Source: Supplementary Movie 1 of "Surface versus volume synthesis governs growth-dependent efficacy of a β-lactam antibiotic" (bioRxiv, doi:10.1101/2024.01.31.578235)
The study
The authors grow E. coli on rich and poor media, add mecillinam, a β-lactam antibiotic that binds PBP2, an enzyme of cell-wall synthesis during elongation, and compare growth, shape and survival in bulk cultures and microfluidic channels.

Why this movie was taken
It shows cells on rich medium (MOPSgluRDM) in a mother machine with narrow, BSA-coated channels (given as 1.6 µm wide and high, 25 µm long) and no side baths. The strain is RJA002, an MG1655 derivative with constitutive yellow fluorescent protein. The greyscale frames appear to be the YFP channel (not stated for this file), so bright objects would be cells. Single panel, several parallel vertical channels; their walls are not visible. Images were taken every 5 min with a 40x objective; the printed clock (read as h:min) runs from 00:00 to 16:05. Mecillinam (1.5 µg/ml) is added at 10 h; the printed label reads "No mecillinam" in the first frame and "Mecillinam" in the last. No scale bar.

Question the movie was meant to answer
How do the growth, division, shape and fate of cells held in narrow channels on rich medium compare before and after mecillinam is added?

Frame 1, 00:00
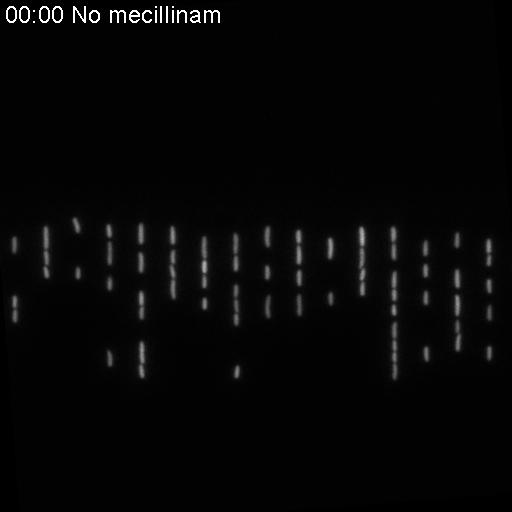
Each *E. coli* cell is a rod whose shape depends on two wall-building machines. The Rod complex, in which PBP2 crosslinks new peptidoglycan alongside RodA and MreB, inserts wall along the cylinder so the cell lengthens at constant width. The divisome, organised by FtsZ and using PBP3, then builds the septum. Mecillinam blocks PBP2 but not PBP3; in other work, treated cells keep adding mass while losing rod shape, becoming wide or round and often failing to divide. Here the drug comes at 10 h, so the question is whether cells confined in narrow channels can still grow, divide and survive once they cannot hold their width. Constitutive YFP fills the cytoplasm, so it outlines each living cell body, and its sudden loss would suggest lysis.

At this drug-free start the cells are uniformly slender rods in single file, with intact elongation geometry. Their lengths vary modestly, as expected of unsynchronised cells, and some sit end to end across narrow dark gaps, probably sisters that divided recently. Most channels are only partly filled, and one cell lies tilted, so the rods are not yet tightly packed. They are also fairly short for rich medium, perhaps because they were loaded from a dense, slow-growing culture; growth itself cannot be judged from one frame.

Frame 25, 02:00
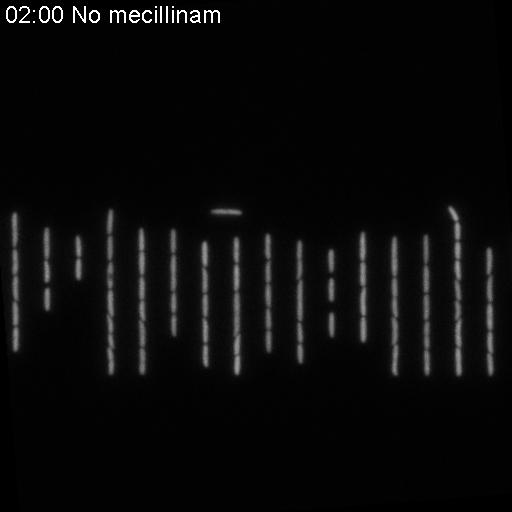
The cells are now growing and dividing as rods, with wall insertion and septation working together. In the third channel, a cell near the mouth is lost and the one left behind lengthens, then divides, so two cells now span roughly four times its starting length. That is about two mass doublings in two hours. The start is slower: across the field, length doubling takes nearly 80 minutes in the first hour and about 50 in the second, as expected of cells leaving lag. Elsewhere, lengthening and new septal gaps merge scattered cells into continuous files.

Typical cells are also longer than at loading, supporting the earlier guess that they came from a slow-growing culture. They also look about a sixth wider, although slightly softer focus may account for part of that. *E. coli* enlarges in rich medium because growth outpaces division until a larger division size is reached; these cells are probably still adjusting, in girth as well as length, rather than losing width control.

Growth pushes the outermost cells from the open ends, where some tilt and one now lies crosswise, presumably turned by flow. Columns shorten abruptly when outer cells leave, so falling cell number in a channel means washout here, not death.

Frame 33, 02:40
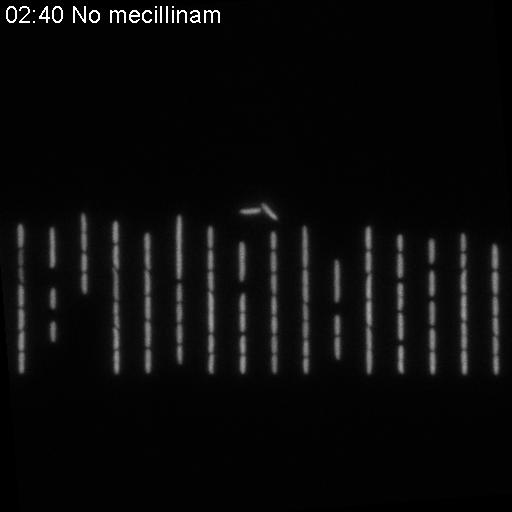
Growth and septation stay roughly balanced in most channels: rods lengthen, split and push siblings outward at nearly constant width. The third channel gives the clearest measure. With no cell visibly lost, its file grows from about 79 to 141 units, a mass doubling roughly every 45-50 minutes. Typical cells are not clearly longer than before, so size adjustment may be largely over.

Two exceptions matter as a drug-free baseline. The outermost cell of the sixth channel becomes about twice as long as most neighbours while keeping its width, so elongation continues while division lags, perhaps through a brief SOS block of FtsZ. In the first channel, two adjacent cells lose about a third of their YFP between 02:25 and 02:30, in step, while the cells on either side stay bright. They then stop lengthening although their neighbours gain about a fifth in length by 02:40. Sudden YFP loss together with growth arrest points to a damaged envelope, probably in sisters of one failing cell, and is hard to explain by defocus.

Expelled cells jam crosswise at the mouths, and loosely held files open gaps as cells slide apart, so gaps alone do not indicate death.

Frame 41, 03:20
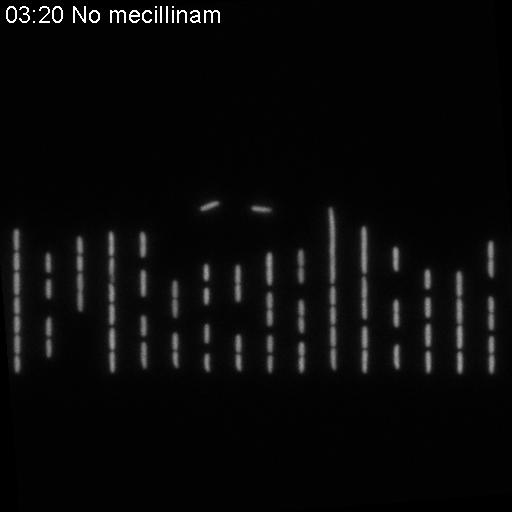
Growth and division continue at constant width, and the second channel now spans one full cell cycle. After its long outer cell washes out, two inner cells become four, and their summed length nearly doubles in 40 minutes, a doubling time of about 45 minutes that matches the earlier estimate. That is slower than the 20-25 minutes usual for rich defined medium at 37 °C; a lower temperature is possible, but none is given.

Elongation and septation separate again in the eleventh channel. The outermost cell grows from about 75 to 135 units without dividing, while its two neighbours become four over a similar length gain. Its Rod machinery apparently works normally while its divisome lags, so drug-free filamentation is occasional here and leaves width unchanged.

The damaged pair in the first channel ends differently. At 02:45 only a very faint body remains at the outer end of that file, as expected if a cell has lost most of its cytoplasm, and by 02:50 it is gone. Lysis is therefore the likeliest reading, though a body being pushed out of focus is possible. The sixth channel's filament is simply washed out. Expelled cells lying crosswise outside also divide, so septation does not need the channel walls.

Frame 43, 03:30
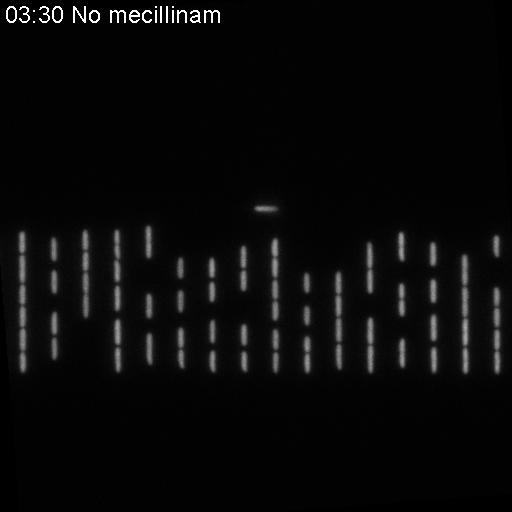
The cells keep growing exponentially as rods, and the eleventh channel's filament elongates at about the same relative rate as the cells behind it. It lengthens by roughly a tenth in five minutes, while the rest of its file gains about 16% in ten; both fit the 45-minute doubling seen across the field, although such short intervals are imprecise. This supports the earlier reading that its delay lies in division, not wall elongation or mass growth. Its narrow body curves once it projects beyond the channel, probably bent by flow, and it is then lost without visibly dividing: washout is likelier than lysis.

In the sixth and tenth channels, paired sisters separate clearly between 03:25 and 03:30. In other work, amidases split the shared septal wall after cytokinesis; that step is probably finishing here, with growth or fluid motion then moving the sisters apart. Width remains uniform, so this drug-free state combines occasional division delay with intact rod-shape control.

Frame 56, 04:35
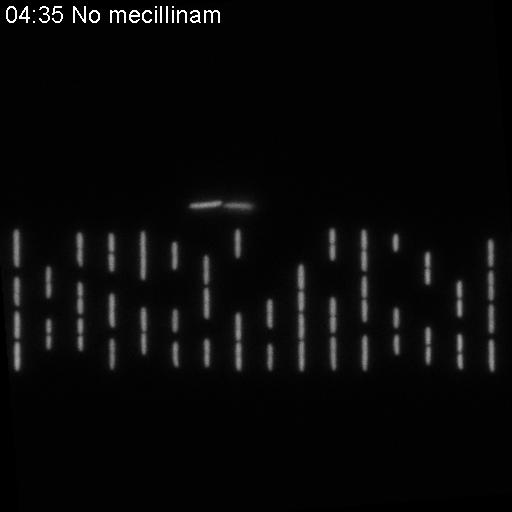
The cells keep the same drug-free balance: wall insertion lengthens each rod at steady width, septation follows, and growth pushes older siblings out. The cell lying crosswise outside the eighth and ninth channels gives a clean clock. It lengthens, constricts near its middle at 04:00, and by 04:15 its two daughters have come apart and swung past each other. Their summed length goes from about 43 to 111 units in 65 minutes, a doubling time of roughly 45-50 minutes. Growth outside is thus close to the earlier in-channel estimates, so confinement probably does not limit it.

One daughter is dimmer and blurrier yet still elongates, so it is alive and probably out of focus. That differs from the pair in the first channel, which dimmed abruptly and stopped growing; continued growth is what separates a poorly focused cell from a leaking one.

The outermost cell of the fifth channel reaches about 87 units without a clear gap, while the similarly long cell behind it has split, again suggesting variable division timing. Washout thins the ninth channel without visible lysis.

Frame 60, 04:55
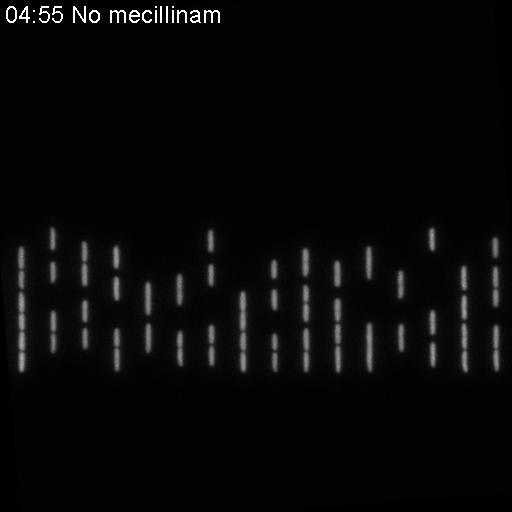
The cells keep doubling mass and dividing as uniform-width rods, and several files now complete a round of septation together. In the second and ninth channels two cells become four with none lost. In the second, summed length rises from about 109 to 150 units in 20 minutes, a doubling time of roughly 45 minutes, matching earlier estimates. Sisters there then drift apart, so their septal wall has been fully split and nothing packs them tightly.

Division timing still varies: the innermost cell of the twelfth channel lengthens from about 61 to 85 units without a clear septal gap, at nearly the same relative growth rate. This again points to a later division rather than altered elongation.

The fifth channel's long outer cell is gone by 04:40, and the two crosswise daughters outside disappear together by 04:45. Other outer cells leave around the same time, so flow probably carried them off; their fates are unknown, and nothing visible indicates lysis.

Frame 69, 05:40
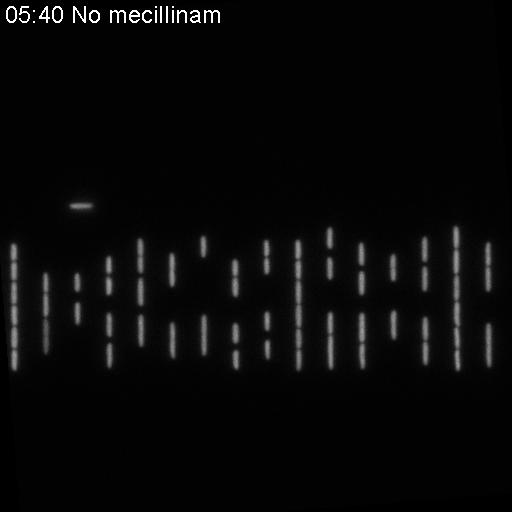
The cells still grow and divide as uniform-width rods, and the twelfth channel now shows that a late division can be made up quickly. Its long inner cell, noted at 04:55, splits by 05:10, and both daughters have divided by 05:40. The single cell of about 85 units becomes four totalling roughly 175, doubling its length in about 43 minutes. Two divisions close together, at ordinary growth, bring the descendants back to typical size, so its divisome was delayed rather than disabled. The outer cell in this channel also elongates, then projects from the mouth and is gone by 05:25, most likely washed out.

A cell lying crosswise outside the third channel grows from about 47 to 65 units by 05:30. A shorter cell remains at 05:40, so it probably divided and lost one daughter to flow.

The innermost cell of the second channel dims but keeps elongating, which argues against lysis. Defocus or a lower YFP concentration could explain it.

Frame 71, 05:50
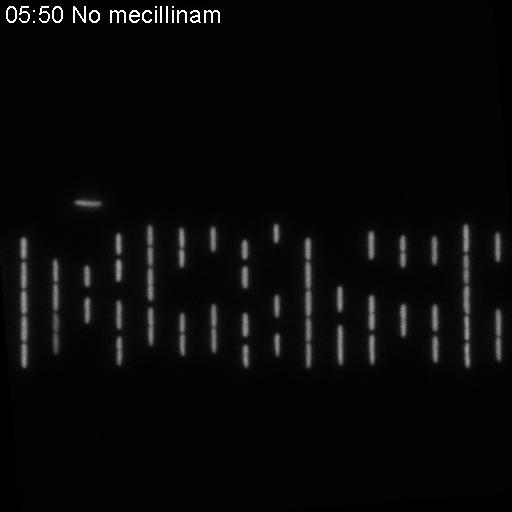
The cells keep doubling about every 40 minutes as rods, and the dim innermost cell of the second channel now shows a septal gap near its middle. Its cytoplasm appears split into two daughters that are still dim, so its divisome works and envelope damage becomes an even less likely cause of the weak YFP.

The sixth channel completes a round of division: both rods split, and their summed length goes from about 121 to 145 units in ten minutes at unchanged width. Inner cells of the seventh and sixteenth channels also septate. The crosswise cell outside, probably the remaining daughter of the earlier one, grows from about 41 to 49 units, a similar rate.

The eleventh channel loses one outer cell by 05:45 and the other by 05:50, while its inner pair stays bright and moves apart. Outer cells also leave several other channels, consistent with continued washout; no inner cell visibly lyses.

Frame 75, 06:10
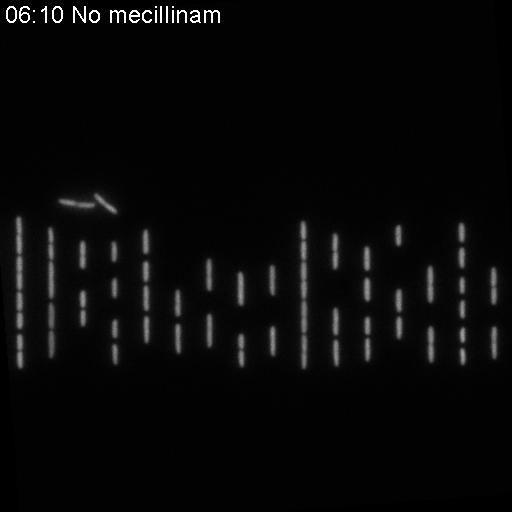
The cells continue steady exponential growth, with wall insertion and septation coupled loosely enough that some files divide while others only lengthen. In the eleventh channel, two rods become four with none lost, their summed length rising from about 115 to 155 units in 20 minutes. In the ninth, the inner pair grows from about 79 to 108 units without a clear septal gap. Both give a doubling time near 45 minutes at unchanged width, so elongation rate is similar whether or not a septum is being completed.

The two dim daughters in the second channel now have a distinct gap between them and have lengthened from about 71 to 93 units together. They are alive and dividing, so weak YFP here is a poor sign of death.

By 05:55 a tilted rod appears outside the fourth channel, probably its expelled outermost cell, and it keeps elongating. Other outer cells disappear, consistent with washout. No inner cell visibly lyses.

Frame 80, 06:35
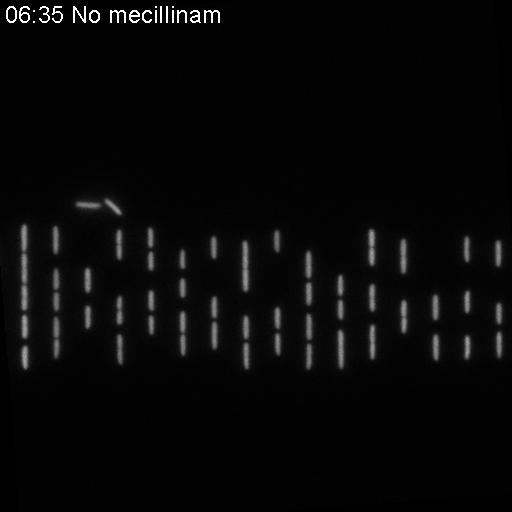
The cells continue steady drug-free growth as rods, and the dim lineage in the second channel now completes a full cycle. Its two daughters, whose septal gap appeared at 05:50, become four cells by 06:25, an interdivision time of about 35 minutes, and their summed length rises from about 98 to 145 units between 06:10 and 06:35, a mass doubling near 45 minutes. Their YFP also recovers most of the way toward that of their neighbours. Ordinary growth, prompt division and returning brightness show that these cells are healthy and that their weak YFP was temporary, or a focus effect, rather than a failing envelope.

The sixth channel agrees: two rods become four with none lost, gaining nearly half their summed length in 25 minutes.

In the fourteenth channel, the inner cell divides while the outer one lengthens to about 90 units without a clear gap, then is gone at 06:35. It was near the mouth, so washout is likelier than lysis. The eighth channel's outer cell likewise reaches about 90 units and only now shows a first faint constriction, while lengthening about as fast as its divided neighbours. Wall elongation thus proceeds whether or not septation is on time, with width unchanged.

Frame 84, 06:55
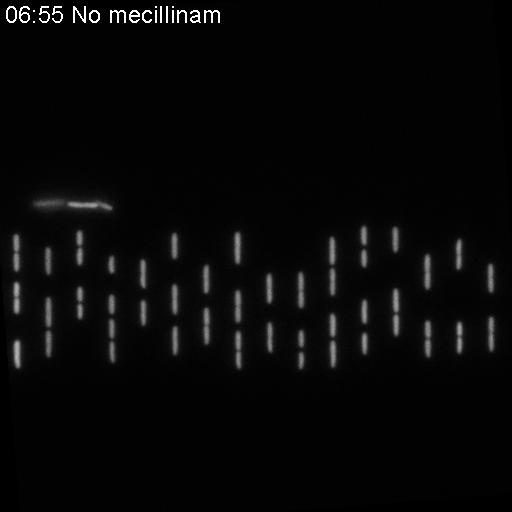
The cells keep up drug-free rod growth, and the late-dividing outer cell of the eighth channel now resolves its delay. It lengthens to about 105 units by 06:45, with a septal gap near its middle visible from 06:40, and only the inner half remains at 06:50, so it divided and then lost the outer daughter, probably to flow. Its divisome was late rather than blocked. Behind it, two cells become three, and their summed length goes from about 88 to 123 units.

The third channel gives a clean round of division: two rods become four with none lost, from about 86 to 119 units in 20 minutes, a doubling time near 43 minutes at unchanged width. Three of the four granddaughters in the second channel's dim lineage remain and keep elongating.

Outer pairs leave the fourth and fifth channels abruptly, consistent with washout. Some of the fourth's probably join the cells lying crosswise outside, where overlap and defocus obscure identity, so dimness there is not evidence of death. No inner cell visibly lyses.

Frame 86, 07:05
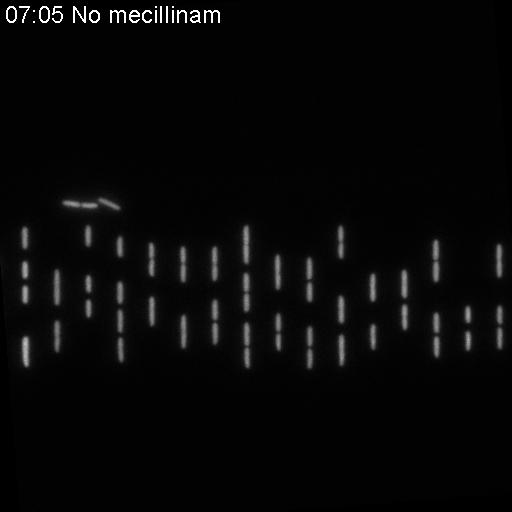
The cells keep growing as drug-free rods, and division now tracks cell size. In the fifth, eighth, ninth, tenth and fourteenth channels, cells of roughly 52-64 units constrict near their middle and become two similar daughters. Inner cells of the seventh and sixteenth show their septal gaps more clearly. In the fourth channel, four shorter cells, about 32-37 units, lengthen without a new gap. Summed length there rises from about 136 to 157 units in ten minutes, a doubling in 45-50 minutes, similar to the dividing eighth channel. Growth thus looks alike while division waits for a larger size, as the adder model describes for *E. coli*. Midcell placement probably reflects Min and nucleoid occlusion positioning FtsZ.

Outer cells disappear abruptly from many channels, as washout predicts; the dim crosswise cell outside is gone by 07:00, fate unknown. Its bright neighbour resolves into two end-to-end rods, probably sisters, still of normal width. No inner cell visibly lyses.

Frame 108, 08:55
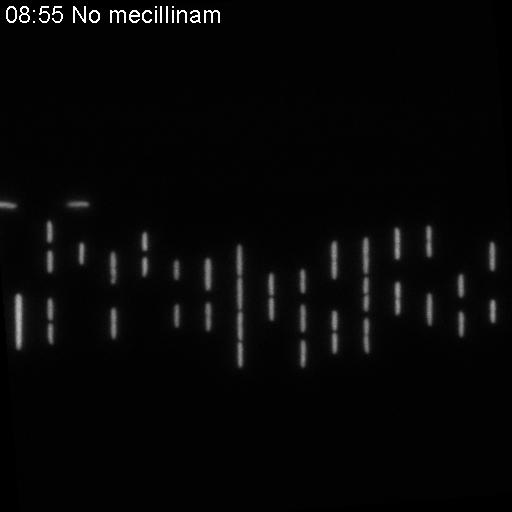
The bulk of the cells remain in drug-free exponential rod growth, but one has left that state. The innermost cell of the first channel takes the whole interval to lengthen from about 54 to 99 units, a doubling time near two hours, and never clearly divides. Because both mass growth and division lag, a divisome block alone is a poor explanation, unlike the earlier filaments. DNA damage or another stress is possible. It still makes protein, since its total YFP roughly doubles along with its length, and its high brightness would fit weaker dilution by growth. It is also about 15% wider than its neighbours, measured at half its own brightness, so moderate widening can arise here without any drug.

Its neighbours are healthy: the eighth channel's file goes from about 120 to 215 units between 08:20 and 08:55, doubling in 40-45 minutes. The third channel is down to one short cell by 07:40, probably after its loosely held inner cells slid out. That survivor grows from about 25 to 57 units by 08:35, septates, and then apparently loses a daughter to washout. No lysis is evident.

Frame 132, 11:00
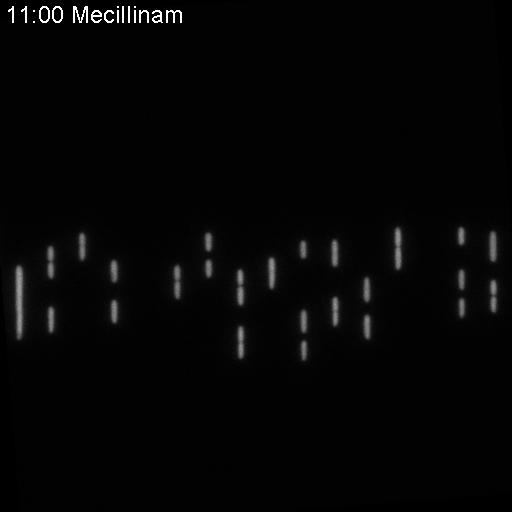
The cells have passed from drug-free growth into early mecillinam exposure, and the first loss of width control is already measurable. The drug is given as added at 10 h, and the printed label changes between 10:25 and 10:35. Typical width is flat until then, but by 11:00 the cells are nearly a tenth wider, with the cells furthest inside their channels lagging. This slow onset fits PBP2 block: the old cylinder wall holds its shape until enough new wall is laid without normal Rod activity. Delayed drug arrival at the inner ends may add to it.

As cells widen, they lengthen less, with length doubling in about 60 minutes after 10:35 rather than 45. Since girth is rising, volume still doubles in roughly 40 minutes, so mass growth is redirected rather than slowed. Septation continues: the tenth channel's innermost cell splits into separated daughters.

The first channel's undivided cell lengthens only from about 99 to 131 units in two hours, a slowdown that began without drug. A filament in the fourteenth channel doubles to about 148 units without clearly dividing, then is gone by 10:00. That channel and the fifth empty before the label changes, consistent with washout rather than killing.

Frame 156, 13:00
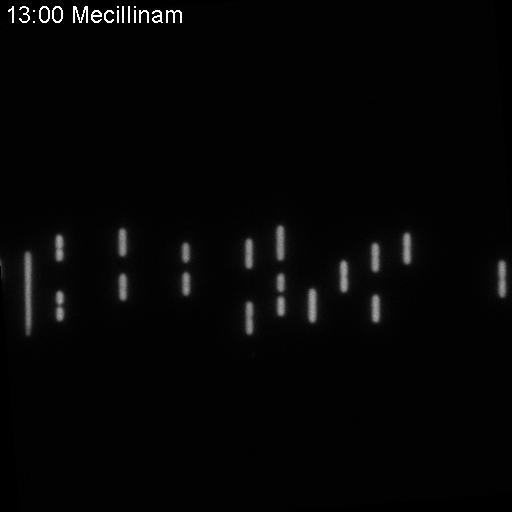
The growing cells have become clearly stout under mecillinam while still lengthening and dividing as rods. Width climbs smoothly from 11:00, and by 12:30 it is about a third greater than before the drug, as expected if new cylinder wall is inserted without normal PBP2 activity. It then levels off, with little variation between cells. Such a uniform limit suggests that the channel walls restrain further widening, although partial PBP2 inhibition could also set a new width.

Length growth is slowest while cells widen fastest, doubling in about 65 minutes near 11:30, and returns to about 45 minutes by 13:00. Estimated volume doubles in about 40-45 minutes throughout, so mass growth is not visibly slowed. From 12:00 to 13:00, the ninth channel's single cell becomes three with none lost, from about 53 to 128 units. Its inner daughter divides while the outer reaches about 62 units undivided. Midcell gaps in the second and eighth channels also show a working divisome, now closing a wider septum.

The first channel's filament adds only about 18 units in two hours and does not widen, so it is now slimmer than its neighbours, as expected if widening requires new wall. The third, seventh and fifteenth channels empty abruptly, more likely by washout than lysis.

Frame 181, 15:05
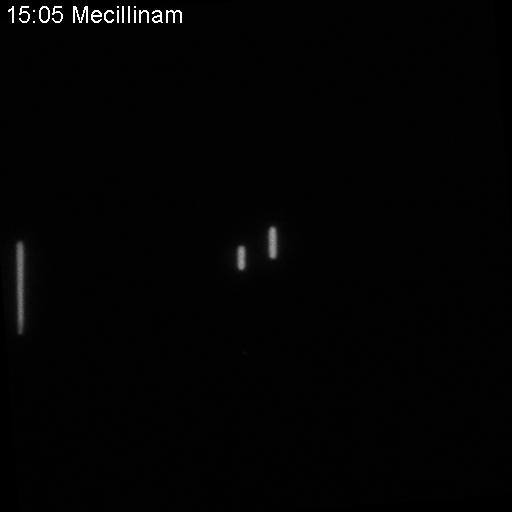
The few remaining cells, five hours into mecillinam, still grow and divide as stout rods whose width has stopped rising. They stay about a third wider than before the drug, with no rounding or bulging, through several further doublings that should have replaced most of the old wall. Rod geometry is therefore being held by something other than fully normal PBP2 activity, most simply the surrounding channel walls, though incomplete inhibition remains possible. The cells still slide along the channels, so they are not jammed.

In the eighth channel, two short sisters lengthen together from about 31 to 50 units each between 14:00 and 14:25; one remains, and at 14:45 it is roughly 70 units with a midcell gap, then a single cell of about 43. In the ninth, a survivor goes from about 38 to 56 units in the last 20 minutes. Length doubling near 45 minutes thus persists, and septation works. The tenth channel's cell instead reaches about 97 units undivided by 13:35 and is then lost, so division timing still varies as it did without drug.

Occupied channels fall from eleven to three, often after division, without fading cells. The files were already sliding outward before the drug, so washout is likeliest, but unseen lysis remains possible. The first channel's filament adds about 16 units, undivided and intact, and slowly dims.

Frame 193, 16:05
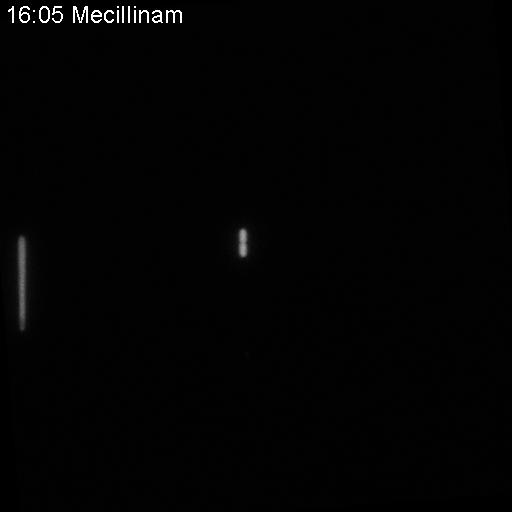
Six hours into mecillinam, the last dividing lineage still grows and divides as a stout rod. The eighth channel's cell lengthens from about 43 to 68 units, shows a septal gap by 15:35, and loses one daughter by 15:45. The remaining daughter grows from about 37 to 50 units in 20 minutes and already has a midcell gap at 16:05. Both stretches imply length doubling in about 40-45 minutes, as before the drug. Its length at this second gap lies within the drug-free range, but its greater girth means that it divides at a larger volume.

Width stays about a third above the drug-free value without rising further. PBP2 is thus probably impaired, while the divisome, which uses PBP3, still closes septa, and the channel walls may supply the limit on width that the Rod complex no longer does. One lineage cannot represent the population.

The ninth channel's cell vanishes by 15:15 without visible rounding or fading, so washout is likelier than lysis. The first channel's filament, about 164 to 166 units, has almost stopped growing and keeps dimming while remaining intact, extending its pre-drug slowdown. A slow, even decline fits halted YFP synthesis with bleaching or turnover rather than lysis. Loss from loose channels, rather than visible killing, therefore dominates here.

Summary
*E. coli* stays a rod because PBP2 and the Rod complex insert cylinder wall while the FtsZ–PBP3 divisome builds septa. From 00:00 to about 02:40, loaded cells left lag and enlarged. Until 10 h, they doubled in length about every 45 minutes, divided near the middle at nearly constant width, and pushed siblings out. Occasional cells divided late while elongating normally. One adjacent pair lost YFP abruptly at 02:30, stopped growing and probably lysed, and from about 07:00 one cell in the first channel grew slowly without dividing, all without drug.

The label changes between 10:25 and 10:35. Cells were nearly a tenth wider by 11:00 and about a third wider by 12:30, after which width levelled off uniformly until 16:05. Lengthening slowed while cells widened, then recovered, so volume growth stayed roughly constant. PBP2 inhibition therefore relaxed width control without stopping growth or septation, and confinement probably kept the cells rod-shaped. All sixteen channels held cells at 08:55, but only two at 16:05. Files were already sliding outward before the drug, and cells vanished without visible rounding or fading, so washout is likeliest, although lysis between frames remains possible.

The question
Growth and division clearly continue under mecillinam: length doubling returned to about 45 minutes, one cell became three between 12:00 and 13:00, and the eighth channel's lineage still divided at 15:35 and 16:05. Shape changed to stout rods of similar length, with no spheres. In the companion rich-medium movie with side baths, cells given the same dose ballooned, some faded to ghosts, and the channels were empty of intact cells by about 17 h. The drug thus acts in this kind of setup, and narrow walls probably limit its effect on shape and lysis. Survival is only partly resolved: no cell visibly lysed under drug, but channels were losing cells beforehand (two emptied by 10:00), expelled cells cannot be followed, few lineages remain, and there is no untreated late control.

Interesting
1. Width stops rising at nearly the same value in every growing cell. Wall contact would explain this, and so would a new width set by partial PBP2 inhibition. Confidence in the plateau is high, in its cause moderate. Channels of several widths, imaged with the walls visible, would separate the two. Widening itself is a stress: in other work, wider *E. coli* activate the Rcs envelope response, which is needed to survive mecillinam (PMC12528386), so an Rcs reporter would show whether confined cells rely on it.

2. The first channel's cell grew slowly from about 07:00, reached about 166 units without dividing, and neither widened nor lysed under the drug. Its total YFP stopped rising at about 11:00 and later declined. DNA damage or another stress may have left it nearly dormant, and slow wall synthesis may spare it from mecillinam. The slowdown is clear; cause and protection are guesses. SOS and nucleoid reporters, followed by drug washout, would test them.

3. The twelfth channel's late-dividing cell became four cells by 05:40 at ordinary growth, so delayed division can be recovered quickly. Confidence is moderate. Tracking FtsZ rings and chromosome segregation would show whether ring assembly or unfinished segregation caused the delay.

